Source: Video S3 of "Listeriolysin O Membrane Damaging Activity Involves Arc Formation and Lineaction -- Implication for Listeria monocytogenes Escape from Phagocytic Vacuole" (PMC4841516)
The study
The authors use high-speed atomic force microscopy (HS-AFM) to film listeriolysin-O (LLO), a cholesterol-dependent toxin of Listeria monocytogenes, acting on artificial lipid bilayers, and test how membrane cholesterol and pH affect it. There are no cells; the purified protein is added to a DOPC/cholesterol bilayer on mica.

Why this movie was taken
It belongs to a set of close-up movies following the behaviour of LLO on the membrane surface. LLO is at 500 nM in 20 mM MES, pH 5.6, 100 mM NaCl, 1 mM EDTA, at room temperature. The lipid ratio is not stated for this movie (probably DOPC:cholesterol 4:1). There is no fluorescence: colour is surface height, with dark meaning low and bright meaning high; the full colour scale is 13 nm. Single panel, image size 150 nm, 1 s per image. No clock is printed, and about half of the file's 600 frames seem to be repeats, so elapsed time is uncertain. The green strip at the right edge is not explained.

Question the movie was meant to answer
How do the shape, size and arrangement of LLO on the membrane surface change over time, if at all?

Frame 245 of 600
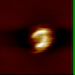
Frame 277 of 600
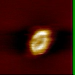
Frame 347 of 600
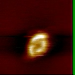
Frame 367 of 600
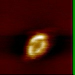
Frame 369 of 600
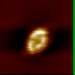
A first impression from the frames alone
A third piece fills the roughly 20 nm gap in one step and then matures into a ridge. Seen: the hook keeps its opening for about 65 frames. A ragged mid-height wall then spans it between 275 and 276, while the older arcs move only a few nanometres. Over later frames the wall sharpens to about the height of the original arc, and it survives the tip-like change at 508, so it is not just a ghost contour. Inference: an oligomer that happened to fit was captured, or several subunits filled the gap within one image and then ordered. Capture of a gap-sized piece would be a way to complete rings that differs from an arc bending shut.

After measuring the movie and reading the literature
A toxin ring closes in one jump
In one film of one object, an open hook of the toxin listeriolysin on an artificial membrane stays open for 67 images and is then closed within one image by an extra wall about 22 nm long; the wall may be a ready-made fragment, but its arrival was not seen.

Listeriolysin (LLO) forms arcs on membranes, and arcs may anneal. This movie shows one hook becoming a closed ellipse. Does a third piece close it in one step? How the wall arrived cannot be tested here: nothing is seen arriving, there is one closure (1 object, 1 movie), and images are 1 s apart.

The step itself is real. The gap patch goes from 1.4 to 7.0 nm between frames 275 and 276, about 14 times the usual scatter, and stays. The hook had kept its area for 67 images (1075 nm2) and then holds 1358 nm2. The difference is one compact lobe of about 23 x 12 nm between the free ends. The upper arc moves 0.4 nm and the right arc 1.4 nm, so no arc bent shut. There is no position jump like those at 369 and 514, and the wall outlasts the change near 508, though the background level shifts at the step.

The second half of the claim needs correcting. The wall does not grow taller: 7.8 nm at first, 8.1 nm seventy images later. It becomes smoother, but it matches the lower arc because that arc drops from 10.0 to about 8 nm. Whether that drop is molecular or a tracking effect cannot be told.

Docking of a ready-made fragment is the best guess, at about 55%. The paper's average of 2 subunits per second is too slow for up to 9 subunits. Four other one-frame additions were found: at 76 and 209 here, in S2 and in S4. Against it, the 76, 209 and S4 steps coincide with imaging changes, the S4 piece later loses height, this object also grew slowly between 81 and 205, and the lower tip rose again just before closure. A floppy end that locks, or fast addition, would look alike.

Fig 2c shows what appears to be this event, open at 89 s and closed at 97 s, and the text calls it annealing of neighbouring arcs. The third wall and one-image timing are not mentioned in what I read. In streptolysin O, oligomers were seen to diffuse and join into rings, in the pore state; for suilysin, growth by single molecules was argued. This is a single new case of a known kind. Sub-second imaging of many open hooks would decide.

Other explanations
1) Fast filling by several subunits within one image, about 17%. About 22 nm at 2.5 nm each is up to about 9 subunits (fewer after tip broadening) in 1 s, against the paper's average of about 2 per second. For: allowed by the frame time. Against: 67 images with no net growth. 
2) A wall already there but mobile or floppy, for example the untracked end of an existing arc, that locks at 276, about 20%. For: variable gap height, the tip patch rising before closure, a low 1-1.5 nm foot below the gap. Against: mid-gap rows at the future wall site are near or below background before 276, apart from the slope of neighbouring arcs; but an untracked mobile part would leave no height. 
3) Existing arc slid or bent shut, about 3%. Against: shifts of 0.4 and 1.4 nm and a 26% gain in area. 
4) Tip, feedback or a cut in the movie, about 5%. For: background level changes at the step. Against: the new lobe is local, the older arcs keep their shape (correlation 0.97-0.99), the wall outlasts 508, and there is no position jump as at 369 and 514. A few missing images cannot be excluded; Fig 2c brackets closure only to 89-97 s.

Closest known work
Nearest: PMC9884259 (passages opened), HS-AFM of streptolysin O: small arcs or rings in the pore state diffuse, bind to each other and form a ring, with no gradual subunit growth. Same: a related toxin, closure by oligomer joining. Differs: pore state, after washing, and arrival was seen; here the authors call the object a prepore and toxin is present. What is left as new: one LLO example with the closing wall timed to one image while the older arcs stay put. 
PMC4841516 (source, opened): annealing of neighbouring arcs. 
PMC4381977 (passages opened): suilysin interlocked arcs; argues growth by one molecule at a time rather than by merging of larger assemblies, and arcs in pore form do not evolve further. Contrast. 
PMC9457685 (passages opened): perfringolysin O grows by single monomers; it cites earlier work, including the source paper, for arcs coalescing. 
PMC4043118 and PMC4823331 (abstracts only): pneumolysin arcs, kinetic trapping.

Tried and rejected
Repeated frames: no exact copies, no neighbour noise correlation once slow background was removed; the raw version was useless because of fixed background. First registration stuck at zero; redone from a grid start. Streak counts at the left edge before and after closure overlap (0.20-0.38 and 0.07-0.40 per frame), so they say nothing about arriving molecules. Skeleton length in S2 was too noisy to use, and S2 area scatters between 608 and 896 nm2 after its step. Reading the fall of the lower arc as membrane insertion: not supported, since tip tracking and display scaling can do the same. The systematic step search was run on the main movie only; the S2 and S4 steps were picked by eye and then measured.

